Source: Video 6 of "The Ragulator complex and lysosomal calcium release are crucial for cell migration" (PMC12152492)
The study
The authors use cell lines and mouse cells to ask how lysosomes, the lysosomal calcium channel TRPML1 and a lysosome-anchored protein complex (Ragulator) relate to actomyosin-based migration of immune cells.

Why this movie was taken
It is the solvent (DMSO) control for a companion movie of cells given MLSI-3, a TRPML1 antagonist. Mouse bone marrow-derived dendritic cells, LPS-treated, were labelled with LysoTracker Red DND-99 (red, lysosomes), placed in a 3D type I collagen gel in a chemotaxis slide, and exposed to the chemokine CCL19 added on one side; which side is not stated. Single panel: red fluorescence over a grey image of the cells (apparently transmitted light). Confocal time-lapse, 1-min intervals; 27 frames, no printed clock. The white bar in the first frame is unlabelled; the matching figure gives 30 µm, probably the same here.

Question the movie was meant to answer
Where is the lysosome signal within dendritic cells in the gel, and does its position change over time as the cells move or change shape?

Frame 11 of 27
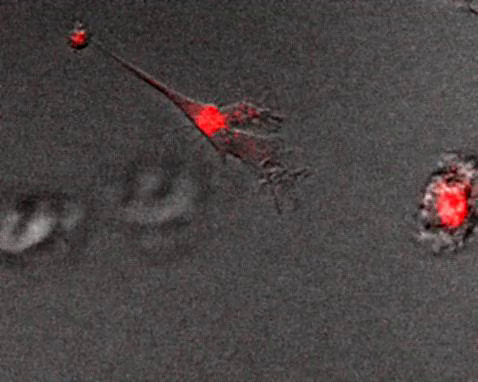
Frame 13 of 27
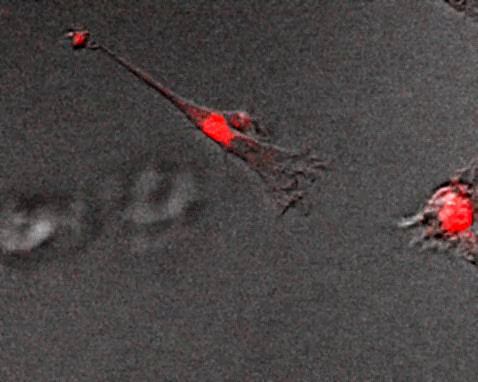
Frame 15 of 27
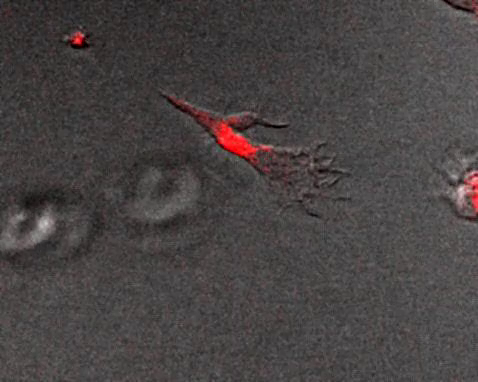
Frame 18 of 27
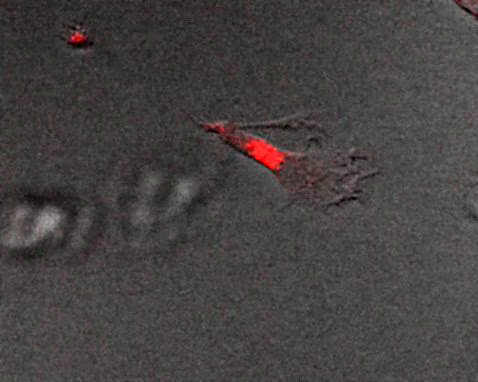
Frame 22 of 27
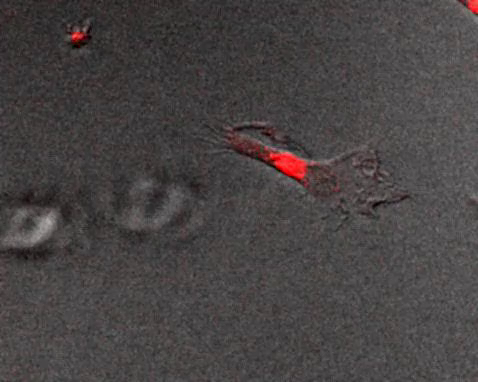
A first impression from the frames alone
LysoTracker spots are present in the side arm around its two withdrawals, but nearly absent while it grows. Seen: the side arm carries many LysoTracker spots in frames 10-11. It is then withdrawn to a labelled stub in frames 12-13. During regrowth (about frames 15-19) the thin arm is almost unlabelled. A distinct spot appears near its end in frames 20-21, and the arm shortens, bends, hooks and rounds up in frames 22-24. In the second episode the spot appears one to two minutes before the collapse, so crowding by shortening does not easily explain its first appearance. Known: lysosomes can release calcium through TRPML1, and calcium can promote myosin II contraction. Inference: lysosome entry might mark, or locally trigger, withdrawal of a losing protrusion, so lysosomes could act in any contracting part of the cell and not only at the rear. Against this, the winning arm also contains spots in frame 11 and is not withdrawn, so entry alone is not sufficient. Focus shifts of a thin arm are another explanation. One arm in one cell, two episodes.

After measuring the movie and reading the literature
Lysosome signal looks denser as one arm collapses
In one arm of one dendritic cell, lysosome signal looked faint during growth and dense during withdrawal, but equally bright spots came once before growth and once before collapse, and the total signal in the arm did not measurably change within a wide error.

The tests this idea needs most cannot be run here: there is one focal plane, one frame per minute, no calcium or myosin reporter, and one arm. The test that could be run, whether signal enters the arm before it withdraws, is inconclusive on totals and goes one each way on spots.

A leukocyte in a gel sends out several protrusions and must withdraw all but one. The first reader saw a losing side arm look empty of lysosomes while growing and labelled around its withdrawals. The sequence is largely visible: red in the arm at frames 10-11, a bright stub at 13, a thin dim arm afterwards, a tip spot at 20-21, then hooking and rounding. The frame-20 spot is real, since empty gel gave no peak as high.

The contrast with growth does not hold. At frame 16 the growing arm has a distal spot of 31 units, against 35 at frame 20, and then lengthens from about 20 to 30 um. So one of two bright distal spots was followed by growth and one by collapse. The advancing front also has spots in 11 of 11 frames.

Total red in the arm shows no significant change in either withdrawal: 1.10-fold [0.90-1.38] from frame 11 to 13 and 1.50-fold [0.93-3.33] from 19 to 25. The second interval is wide, so a real rise is possible. Within the tip, red nearly doubles from frame 19 to 20, in the frame where the forked tip folds into a bulge. I infer local gathering of signal already in the arm, but arrival or a focus change could contribute. Density follows the length change just completed (rho -0.70) rather than predicting the next (rho -0.37, p 0.29).

In the MLSI-3 movie there is no comparable arm; labelled front prongs there give one example each way.

The source paper measures tail and body only. Fig S1C shows this cell, and its source data hold one profile per condition, with no side arm scored. The nearest paper I opened shows that dendritic cells withdraw competing protrusions through microtubules, Lfc and myosin II. Small lysosomes moving toward the front are also reported. What would be new is a lysosome role in a losing arm, and that is untested. I put about 70% on concentration by shape change and 8% on lysosome entry marking or triggering withdrawal, in this arm only.

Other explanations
1. Lysosome entry marks or triggers withdrawal: about 8%. For: order of events at frames 20-23; tip disk 1604 to 3028. Against: 1 of 2 bright distal spots was followed by growth; the advancing front had 1-6 peaks above 20 in 11 of 11 frames (14-24), in a box that may include body edge.
2. Focus change of a thin arm: about 15% as main cause. For: one plane, spot lost after frame 16. Against: the outline stays sharp in the grey image, frames 16-22. Not excluded.
3. Passive arrival of lysosomes with flow during or after collapse: about 7%. For: possible 1.5-fold rise. Against: the interval includes no rise.
4. Colour bleed or compression: rejected for distal spots (0 false peaks above 20), possible near the root in frames 10-15.
Known microtubule/Lfc/myosin control of arm withdrawal could drive the collapse under any of 2-3 or the main reading; not tested here.

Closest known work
Nearest opened: PMC7265309 (passages). Dendritic cells retract competing protrusions through local microtubule loss, Lfc and myosin II; Lfc-GFP gathers in retracting protrusions. Same: losing arms of dendritic cells. Differs: no lysosome statement in the passages returned. Left as new: only the untested idea that lysosomes take part.
PMC8184920 (opened, passages): lysosomes in the body and rear of dendritic cells in collagen during contraction. Differs: rear, not side arms.
PMC8487646 (opened, passages): TRPML1-Rab7b-myosin II at the rear; small mobile lysosomes move between main cluster and front. Differs: no side arm in the passages returned.
PMC13503823 (abstract, passages): endo-lysosomes at the T-cell uropod.
Bretou et al. 2017 (cited; not opened).

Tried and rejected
Rejected: frame-20 spot as noise; label as specific to withdrawing parts (front labelled in 11 of 11 frames). Not shown: that density predicts the next length change (rho -0.37, p 0.29, 10 intervals).
Withdrawn from my first draft: 'no clear influx at frame 20' as evidence; the jitter test shows the difference is too imprecise.
V5 prongs: a labelled prong extends in frames 9-11 and its peak persists while the front holds; at frame 19 a distal peak precedes front shortening at 20 (262 to 249 px). One example each way, in a drug-treated cell.
Cannot be run on these movies: z-coverage, calcium or myosin reporters, sub-minute order, many arms. Outlines are hand drawn.

